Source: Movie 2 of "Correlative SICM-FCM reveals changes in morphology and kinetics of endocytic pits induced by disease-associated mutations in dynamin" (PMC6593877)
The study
The authors combine scanning ion conductance microscopy, which maps the height of a living cell's surface with a glass nanopipette that does not touch it, with fluorescence confocal microscopy. They ask how dynamin 2 (DNM2) mutations linked to centronuclear myopathy affect single endocytic pits, especially clathrin-coated pits, in Cos-7 cells and patient skin fibroblasts.

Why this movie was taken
It shows a small area of the upper membrane of a live Cos-7 cell transiently transfected with DNM2-R465W-GFP, a mutant in dynamin's middle domain. Left (grey): surface topography, lower areas darker and higher areas lighter, so a pit in the membrane is a dark spot. Right (green): DNM2-R465W-GFP fluorescence of the same area, recorded in the same scan. Imaged at about 28 °C. No clock or scale bar is printed; the frame interval and field size are not stated. Many consecutive frames are repeats.

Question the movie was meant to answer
In a cell expressing this mutant dynamin, how do membrane pits and the dynamin signal behave over time, and how do the two relate in place and timing?

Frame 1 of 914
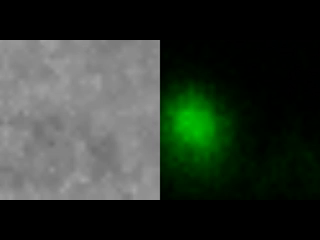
This patch of upper plasma membrane belongs to a live Cos-7 cell, where clathrin-coated pits form, deepen and pinch off to carry cargo inward. Dynamin 2 is the GTPase that normally completes this step. Small amounts join the growing pit, then more assembles as a helical collar around its neck, and GTP hydrolysis constricts the neck and helps cut it. The collar is held together through the middle (stalk) domain, which carries R465W. In other work, centronuclear myopathy mutations in this region make dynamin oligomers unusually stable, so assembly or release at pits could be disturbed. The cell probably also has its own untagged dynamin, which can co-assemble with the mutant. Topography reports only pits open to the outside, so the recording can test whether mutant dynamin and an open pit share place and time.

At the start, DNM2-R465W-GFP is already concentrated in one bright accumulation, with little signal elsewhere. Its blurred width reflects optical resolution, so it could be one assembly or several. The membrane above it is slightly lowered and uneven, with small dips nearby, but has no distinct pit opening. The mutant may be on a nascent or very shallow coat, a closed pit or vesicle just beneath the surface, or an aggregate; one frame cannot separate these.

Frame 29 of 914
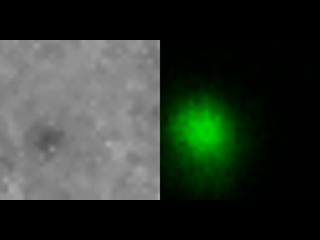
The membrane at the dynamin site is now invaginating: a shallow, uneven depression appears within the DNM2-R465W-GFP accumulation after two or three scans, wavers, and by the latest frame is a compact, darker pit. It stays in nearly the same place, slightly off the centre of the fluorescence but well inside its blur, so the two probably belong to one endocytic site, most likely a clathrin coat bending inward, though clathrin is not labelled. A second dip shows intermittently at the very edge of the view, outside the main fluorescence.

The mutant was therefore concentrated here before the pit became distinct. Its signal rises by about a fifth early on and then stays roughly level as the pit deepens. Early arrival is not abnormal in itself: in Cos-7 cells wild-type dynamin 2 joins coated sites about 25 s before the membrane bends, and then peaks as the pit closes (PMC5953504). What matters is whether a peak and a loss follow at closure here. An older assembly or a neighbouring closed pit hidden in the same spot could look alike. The opening in the latest scan shows that this pit has not yet closed.

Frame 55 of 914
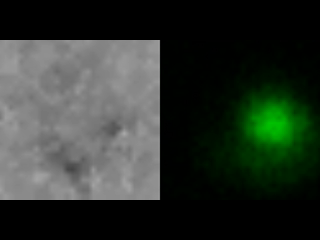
The mutant-dynamin pit remains open without resolving into scission, and a second open pit lies beside it with far less DNM2-R465W-GFP. Early in this interval the first pit and its fluorescence jump together by about half the view, keeping their relative offset. A shift of the scanned field or the cell explains this better than an assembly gliding along the membrane. The same shift places the second pit where a dip was flickering at the edge of the earlier view, so it was probably already there and only now comes fully into sight.

The dynamin-rich pit fluctuates between broad, shallow and compact openings, while its GFP signal spreads briefly, dims modestly and becomes compact again. No large recruitment burst or dispersal accompanies these changes, and bleaching or focus could explain the dimming. The neighbour stays open with only faint GFP haze, so a pit does not need a large mutant pool to form or persist. It may be younger, use mostly untagged dynamin, or be a non-clathrin pit.

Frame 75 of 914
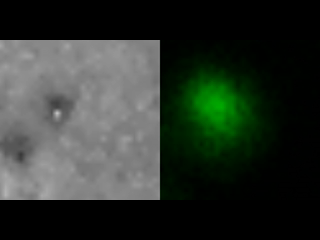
Both pits are still open, and the mutant dynamin stays with one of them. Early in the interval the two pits and the GFP signal are displaced together by nearly the same amount, again indicating a field or cell shift rather than dynamin moving along the membrane. DNM2-R465W-GFP now lies almost directly over its pit, strengthening the case for a single site, while the neighbour still has no distinct accumulation.

The dynamin-rich pit appears weak and narrow in one scan, then broad, then compact and dark, without closing for good. Its GFP dims modestly and looks more diffuse, with no recruitment burst followed by abrupt loss. Slow exchange, bleaching or focus could explain that. Persistent mutant at an open pit fits assemblies that hold on without completing scission, though stalling remains a guess. Raised points flicker mostly inside the mutant-rich pit, in most of these scans, and only weakly in the neighbour. Probe errors over steep membrane could make them, but so could small membrane swellings like the actin-driven caps that close coated pits in Cos-7 cells (PMC5953504). None of them ends the pit.

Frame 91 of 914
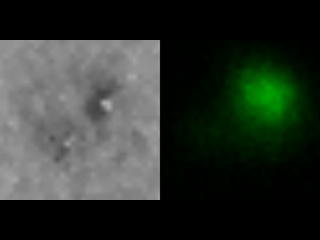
The mutant-dynamin site is still holding together, and its pit has neither closed for good nor lost its DNM2-R465W-GFP. Both pits and the fluorescence move together to the edge of the view and then partway back, keeping nearly the same spacing, so the field or cell has shifted again. Near the edge, the dynamin-rich pit looks broad and shallow. It is distinctly dark again by the latest scan, although the GFP stays roughly level apart from what the edge cuts off. The opening therefore changes shape without matching recruitment or release of mutant.

The neighbour does the reverse: it is deep through most of the interval, then shallow and broken into small dips. It could be starting to close or flatten, but one scan cannot separate this from fluctuation or probe error. Only faint GFP haze lies there, without a burst, so any closure would not visibly involve a large mutant pool. A third, small dip comes briefly into view without distinct GFP.

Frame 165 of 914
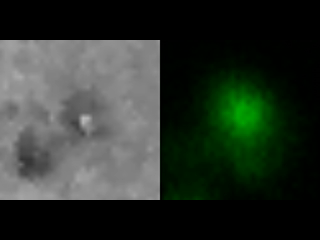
The neighbouring pit was not closing: it reopens by the next scan, narrows briefly, then becomes broad and deep, so the shallowing raised as possible closure was a fluctuation or probe error. It does this with only faint DNM2-R465W-GFP haze and no recruitment burst. Its widening could reflect a growing coat, merging with small adjacent dips, or opening of a non-clathrin pit.

The mutant-rich pit also persists, and beneath its scan-to-scan changes it is growing: its mouth is on average about a quarter larger, and somewhat deeper, than before the field last shifted. Its GFP stays roughly level, so the pit enlarges without a matching gain of mutant. Pit and fluorescence drift together and remain nearly superimposed, which strengthens the case that the mutant is held at this site. Slow turnover of a stable assembly would fit, though individual molecules could still be exchanging. Raised points recur in this pit in about eight of 21 scans but hardly at all in the neighbour at similar depth. That makes pure probe error less convincing; brief local swellings that fail to cover the pit are possible.

Another weak GFP signal enters at the edge beyond the neighbour, intermittently; it is probably a separate dynamin site or mobile structure only partly in view.

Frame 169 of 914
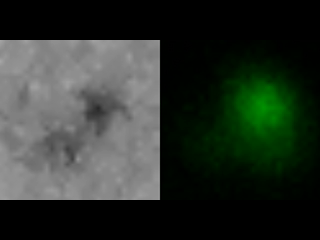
The mutant-rich pit is open and deep again while DNM2-R465W-GFP remains over it, so the broad, shallow opening of the previous scan was not a step towards scission. The pit is now darker and more angular, and the raised point within it has gone, so if that point was a real swelling it did not cap the pit. The GFP is slightly dimmer and more diffuse, with no burst or abrupt loss. Deepening without added mutant again suggests that opening shape and dynamin amount are not tightly coupled here.

The neighbour has become shallow and fragmented, as it did once before reopening, so closure cannot be inferred. Both pits and the GFP shift the same way, but the neighbour shifts further. Distortion during scanning or its changed outline could explain that.

The weak edge signal is gone although the shift should have brought it further into view, weakening my earlier reading of a separate dynamin site merely cut off by the edge; a transient or out-of-focus structure is also possible.

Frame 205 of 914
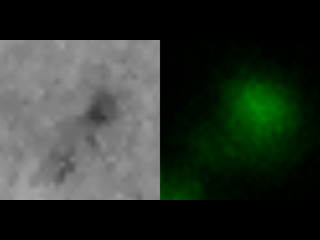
A mobile pool of DNM2-R465W-GFP now visits this patch repeatedly while the first mutant assembly stays with its pit. It shows briefly at the edge near the neighbour, is absent, flickers at another part of the edge, is absent again, and then within one scan draws a long streak across the neighbouring pit and towards the main assembly. Over the next scans it remains as a weak glow at the edge beyond the neighbour. Because each scan takes time, movement during scanning could draw a compact structure into a streak. The membrane shows no matching ridge or travelling pit, so this is probably a vesicle or dynamin cluster moving below the surface, though several brief structures could look similar. The weak edge signal seen earlier may have been such a mobile pool.

The neighbour becomes compact and dark after the streak, then breaks up again, so neither delivery of dynamin nor scission can be inferred. The mutant-rich pit narrows and nearly flattens before darkening again, while its GFP dims only slightly. Its shallowing therefore brings no clear release of mutant, consistent with a long-lived assembly at a pit that has not completed scission.

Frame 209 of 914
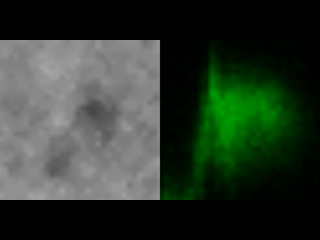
The mobile pool of DNM2-R465W-GFP has come back within one scan, and this time it reaches the mutant-rich pit. Bright new signal fills the space between the two pits and overlaps the flank of the original assembly, which still shows as a separate lobe on the far side. Streaks extend past the neighbour with an edge sharper than optical blur should allow, so the structure was probably moving while it was scanned. That supports a vesicle, tubule or dynamin cluster travelling beneath the membrane, since the topography shows no matching ridge or new pit.

The added fluorescence therefore cannot be read as the long-awaited recruitment burst: most of it lies beside the opening, and the pit has become broader and shallower rather than closing. Docking or fusion with the resident assembly is possible, but simple overlap would look the same. The neighbour has re-formed as a smoother, compact pit, another fluctuation without clear mutant accumulation centred on it.

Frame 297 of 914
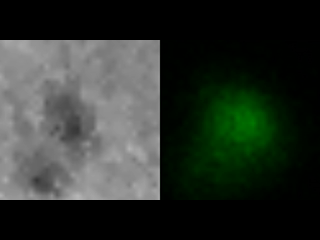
The mobile pool of DNM2-R465W-GFP lingers before it leaves. In the next two scans it fills the space from the resident assembly to the far edge as a broad band, then it retreats to a corner and fades there over several more scans. The resident accumulation is then a single, roughly round patch again, no brighter than before the visit. That argues against lasting docking or fusion and favours a vesicle, tubule or cluster passing underneath.

The resident mutant stays with its pit: both drift together across the view along with the neighbour. The opening still varies from scan to scan, but it has kept growing, and is now on average about a third deeper and a quarter larger at the mouth than in the stretch before the mobile pool appeared. The GFP peak declines gradually while the patch broadens, so its total signal changes little; spread or defocus explains this better than loss of mutant. Continued widening without scission fits a stalled site, but two adjoining pits could also give this broad outline.

The neighbour also stays open, dark by the latest scan. A faint GFP haze now reaches towards it, but with no distinct peak there, recruitment cannot be claimed.

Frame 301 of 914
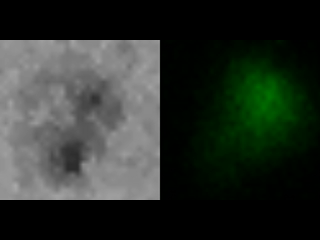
The mutant-rich site remains open, but its broad depression now resolves into a small deep point and a separate shallower lobe beside it. That gives some support to the earlier possibility of two adjoining pits, although one wide, uneven pit whose floor is unevenly sampled could look the same. DNM2-R465W-GFP covers both parts within its blur, so the assembly cannot be assigned to one. Its brightness barely changes as the opening narrows, so there is neither the recruitment burst nor the loss expected around scission.

The two pits and the GFP move together by similar amounts, again a field or cell shift that leaves the mutant held at its site.

The neighbour becomes the larger and deeper opening, with lowered membrane linking it to the mutant-rich site. The weak haze towards it persists without a peak, so this deepening again needs no large mutant pool; the haze may be blur or a small diffuse pool.

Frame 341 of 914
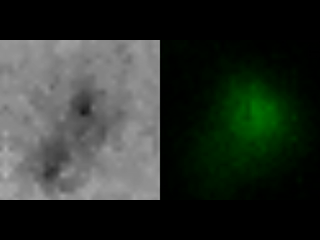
The mutant dynamin site still does not complete scission. Its main opening broadens, elongates and then narrows twice to a small deep point, including in the latest scan, while DNM2-R465W-GFP stays nearly level. A narrowing mouth might suggest neck constriction, but after the first narrowing the pit widened again, so neither counts as progress towards closure. On average the opening is the deepest so far, about twice its depth when the neighbour first came into view, with nearly twice the mouth area. The pit has thus widened slowly, without closing, as its dynamin signal became dimmer and more spread. The thin dim slit in the latest GFP is narrower than optical blur allows, so it is not the hollow of a dynamin collar.

The side lobe recurs in several scans before becoming faint, so the deep point probably sits in a wider, uneven depression or beside a second pit. The GFP peak lies between them, still assignable to neither.

The neighbour changes from compact to broad and ends shallower, still open. No single scan shows a GFP peak there, but taken over the interval the haze forms a shoulder centred on this pit, at roughly a quarter of the resident peak. The neighbour therefore probably carries a small mutant pool of its own. Lowered membrane repeatedly links the two sites, perhaps a shared endocytic area or a local surface fold.

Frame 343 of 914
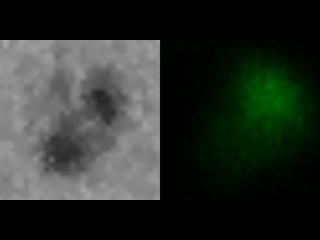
The mutant-dynamin pit widens again, so its latest narrowing to a deep point was not a step towards scission either. Within one scan the opening becomes an elongated trough, while DNM2-R465W-GFP stays over it, slightly dimmer and more diffuse, with no burst or abrupt loss. Both pits and the GFP shift in broadly the same direction. Allowing for that shift, the trough roughly spans the former deep point and side lobe, favouring one wide, uneven pit or two merging pits over two separate ones. The GFP peak now lies nearer the opening. The dim slit has vanished, as expected of a scanning error.

The neighbour also changes from small, broken dips to a broad, deep pit, still with only faint GFP haze. Both openings enlarging together hints at a shared cause, perhaps local membrane tension or cortical movement, though a change in probe sensing could do the same. Lowered membrane still links them.

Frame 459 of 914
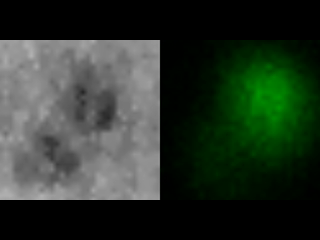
The resident site now gains DNM2-R465W-GFP, its first clear, sustained rise since early in the recording. The mutant first drifts slightly lower. An arm of signal then reaches the site from the edge of the view and mostly disappears by the next scan, leaving a weak glow on that side. About eight scans later the accumulation begins to brighten, climbs by more than half over some five scans while broadening, and then holds level to the end of the interval. A mobile pool may have delivered dynamin, but the delay leaves that a guess, and another structure lying underneath or a focus change could also contribute. The haze by the neighbour brightens much less, favouring a local gain.

The pit beneath weakens and fragments to a shallow dip just before and early in the rise, then reopens as two adjoining dark openings while the mutant is bright. Gain of mutant is therefore not followed by lasting closure here. The higher membrane between the openings weakens my preference for one wide pit, though a fold or a replacement pit remains possible.

The neighbour fragments into several lobes but stays open without its own GFP peak.

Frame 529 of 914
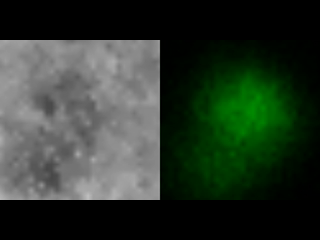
The mutant assembly outlasts the deep openings beneath it. The opening nearest the DNM2-R465W-GFP peak shallows within one scan and does not regain its depth here, while its companion breaks up, nearly flattens and ends as a small dark pit at the fluorescence's flank. This qualifies my view that the mutant's rise was not followed by lasting closure: one opening may have closed or flattened soon afterwards. Breaking up into shallow pieces describes the change better than a single pit shutting.

The GFP stays high throughout, without the abrupt loss normally expected after scission; its peak dims by only about a tenth, gradually, as the patch widens. Mutant retained on a closed, flattened or disintegrating pit would fit unusually stable oligomers, but a separate assembly below the surface could look the same.

The neighbour keeps reshaping, from dark lobes to a smoother depression and back to a fragmented pit. The mutant haze on its side strengthens steadily through the interval, more than on other sides of the main patch, perhaps by redistribution or arrival of a mobile pool; blur alone explains this less easily. Without a distinct peak, recruitment remains unproven. Broadly lowered membrane again joins the sites.

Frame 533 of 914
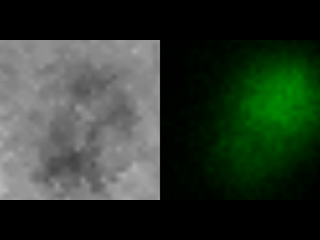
The mutant assembly stays with its patch of membrane, and shallow depressions persist on both sides of the DNM2-R465W-GFP peak. They are softer and slightly shallower than in the previous scan, so the openings here have neither closed completely nor recovered their earlier depth. The fluorescence and depressions move in broadly the same direction, so a field or cell shift explains most of the displacement.

The companion at the fluorescence's flank widens from a small dark pit into a softer depression. The GFP barely changes in brightness, with neither a recruitment burst nor abrupt loss, so reshaping again proceeds without matching change in mutant.

The neighbour's fragments join into a broader, deeper pit. The haze travels with the main patch and still lies off the neighbour's deepest part, so it gives no sign of recruitment centred there. Branching lowered membrane links the sites, perhaps a shared fold or endocytic area.

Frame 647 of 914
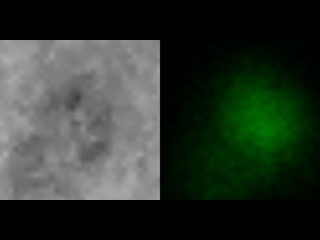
The mutant assembly persists while the membrane beneath it breaks up. The depressions around the DNM2-R465W-GFP peak form a loose arc of shallow pits, sometimes half a dozen separate ones, which join and part from scan to scan. They merge for two scans into a broad trough beneath the peak, then shrink again to broken, shallow dips. The companion at the fluorescence's flank also shallows and returns as a compact, dark pit. Overall the openings are only about two-thirds as deep as the widest stage of the pit, as if one wide pit were disintegrating rather than pinching off.

GFP shows no burst at the trough and no abrupt loss as it shrinks. It falls gradually by about a fifth, so some of the earlier gain may be leaving slowly, although bleaching or focus could do the same. Slow loss uncoupled from pit shape fits long-lived mutant oligomers, but does not prove stalled scission.

The neighbour is broad and deep at first, then loses its compact opening over the last third of the interval and becomes shallow patches. Its place is still mostly in view, so this is a real flattening or break-up, although reopening cannot be excluded. The haze on that side does not vanish with the opening.

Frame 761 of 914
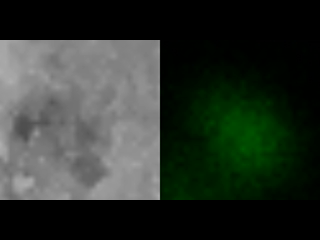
The mutant-rich openings now nearly vanish for a few scans and then come back, while DNM2-R465W-GFP stays. A little after the interval begins, the depressions around the peak fade until the membrane is almost flat. As this happens the GFP rises by about 15%, holds for some three scans, then falls to slightly below its earlier level as dips and a curved trough reappear. A brief gain with flattening followed by a fall is the closest approach yet to a recruitment-and-scission sequence. However, most of the mutant remains, the openings return in the same place, and a focus change could brighten the patch, so closure is not established. In Cos-7 cells some coated pits do close and reopen within 10–70 s (PMC5953504).

Afterwards the GFP dims gradually and spreads towards the companion, which suggests spreading or defocus at least as much as loss. The trough breaks up and cycles through compact and fragmented forms to a broad, soft pit. Beyond the companion, away from the peak, a small opening comes and goes through the second half and is dark in the last scan; only dim GFP reaches it.

The neighbour's compact pit does not return. Where it lay, partly cut by the edge, the membrane shows only shallow patches, yet a weak second GFP maximum becomes distinct close by. Mutant has thus stayed or gathered where the opening was lost.

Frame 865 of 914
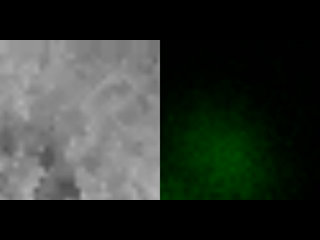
The resident DNM2-R465W-GFP keeps spreading over a patch of membrane that goes on invaginating. Its peak dims to its weakest here by the latest scan, still as one patch, but the patch widens enough that the total signal is nearly unchanged. Spreading of the assembly or defocus therefore explains the fading better than release of mutant. No burst precedes it and no abrupt loss marks scission.

The depression beside the GFP peak splits into small openings, gathers into a compact pit, widens into a deep trough, nearly flattens for one scan, then is dark again, with a second compact pit nearby. A single shallow scan therefore again cannot be taken as closure, though separate pits could be replacing one another there.

The companion darkens briefly and then blurs out. The newer opening beyond it fades and reappears at about the same distance from the GFP peak, which suggests one recurring site without a large mutant pool. Pits and GFP drift together, carrying that opening to the edge and the place of the original neighbour out of view, where only the rim of its GFP still glows.

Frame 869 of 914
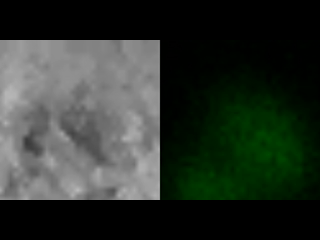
The mutant-rich site is still open and still holds its DNM2-R465W-GFP. The pits and fluorescence have jumped together by about a quarter of the view, and by similar amounts, so the field or cell shifted. Allowing for that, the two compact pits beside the GFP peak fall along what is now one oblique trough. They may have joined, or the membrane between them may have sunk, which favours adjoining pits in a shared depression over one replacing the other. The GFP keeps about the same faint brightness and stays on the trough's flank, so again reshaping needs no added mutant and brings no release.

The shift also brings a second mutant accumulation further into view, nearly as bright at its peak as the resident. It was a glow at the edge before, so it was not recruited within this scan. It lies, relative to the resident patch, where the original neighbouring pit used to be, so this is probably the neighbour's site, now richer in mutant than when its pit was deep. Only shallow dips lie over it, as at a flattened, closed or subsurface structure.

A deep, lobed pit beside the trough has little GFP. Its position fits the newer opening beyond the companion better than the original neighbour.

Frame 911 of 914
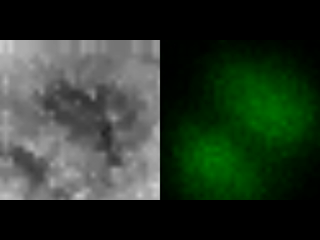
The mutant-rich site ends the recording with DNM2-R465W-GFP still beside an open depression that has not closed for good. The oblique trough first breaks into shallow, scattered dips. It then re-forms as a long, deep cleft, and in the last two scans becomes a broad depression with a narrow branch, the largest opening seen here, as the membrane around it also roughens. The resident GFP stays faint and fairly level while the cleft deepens, so reopening again comes without a matching gain of mutant.

Both mutant accumulations then brighten together within one scan, keeping their spacing and becoming sharper. A focus or detection change explains this better than simultaneous recruitment, though a shared mobile pool remains possible. This recovery shows that much of the earlier dimming was not loss of mutant.

The second accumulation ends as bright as the resident. A trough appears at its flank in the last two scans, where several had shown only shallow dips. It may be a pit opening at the former neighbour's site, but two scans cannot establish that. Persistent mutant beside openings that widen, break up and recur fits stable oligomers with impaired turnover, not proof of blocked scission.

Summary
In endocytosis, a coat bends the membrane inward and dynamin 2 assembles around the pit's neck, where GTP hydrolysis helps cut it. Here, DNM2-R465W-GFP was already concentrated when the overlying membrane was only uneven (frame 1); a depression appeared within it by frame 11 and was a compact pit by 29. The pit then slowly enlarged, to about twice its early depth and nearly twice its mouth area by 301–341, without closing. Mutant signal rose by more than half between 433 and 451. Afterwards the opening broke into shallow fragments (461–647), nearly vanished around 675–679 and came back, while most of the mutant stayed. A neighbouring pit was deep with little mutant until about 600, then lost its compact opening (by 647); a second mutant accumulation became distinct near the same place (687–911). Mobile signal crossed the patch from 193 to 219 without lasting gain. Later dimming was largely spreading or defocus. Pits and fluorescence often shifted together, indicating drift of the field or cell. No clock is shown, so times are frame numbers.

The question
Partly answered. In place, the resident mutant and its pits stayed associated within optical blur, superimposed early (75–165) and side by side later (533–869). In timing, mutant preceded the first distinct pit, but wild-type dynamin 2 also arrives before invagination in Cos-7 cells (PMC5953504), so this alone is not abnormal. What is missing is a burst and near-complete loss at closure. In the companion wild-type movie, dynamin signal peaked as a nearby pit became shallow and was gone two scans later. Here the 433–451 rise led to break-up with mutant retained, and the small rise at 675–679 ended with the openings returning. Pits widened and disintegrated rather than clearly pinching off. This fits stable oligomers, but does not prove blocked scission: there is no clathrin marker or stated interval, and successive pits could replace one another.

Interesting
1. The neighbour's mutant signal grows from about a quarter of the resident peak (301–341) to equal it (909–911), while its pit goes from deep to shallow patches. The order is fairly certain; that both are one site is likely, not proven. Test with a wider field, clathrin labelling and photobleaching recovery of the mutant.

2. Openings widen, split and recur within one lowered patch (301, 533–647, 869–911). This could be a hotspot, a flat clathrin plaque or a fold; cells expressing this mutant can show enlarged clathrin spots (PMC3214065). Test with correlative electron microscopy of the same patch.

3. Raised points appear almost only in the mutant-rich pit (51–165), not in the equally deep neighbour. They may be failed actin-driven caps or probe errors. Test with an actin marker and faster scans.

4. Mutant signal streaks across the patch and leaves (193–219) without a matching ridge. Something moved; whether vesicle, tubule or cluster is a guess. Test with fast TIRF or lattice light-sheet imaging and endosome and microtubule markers.

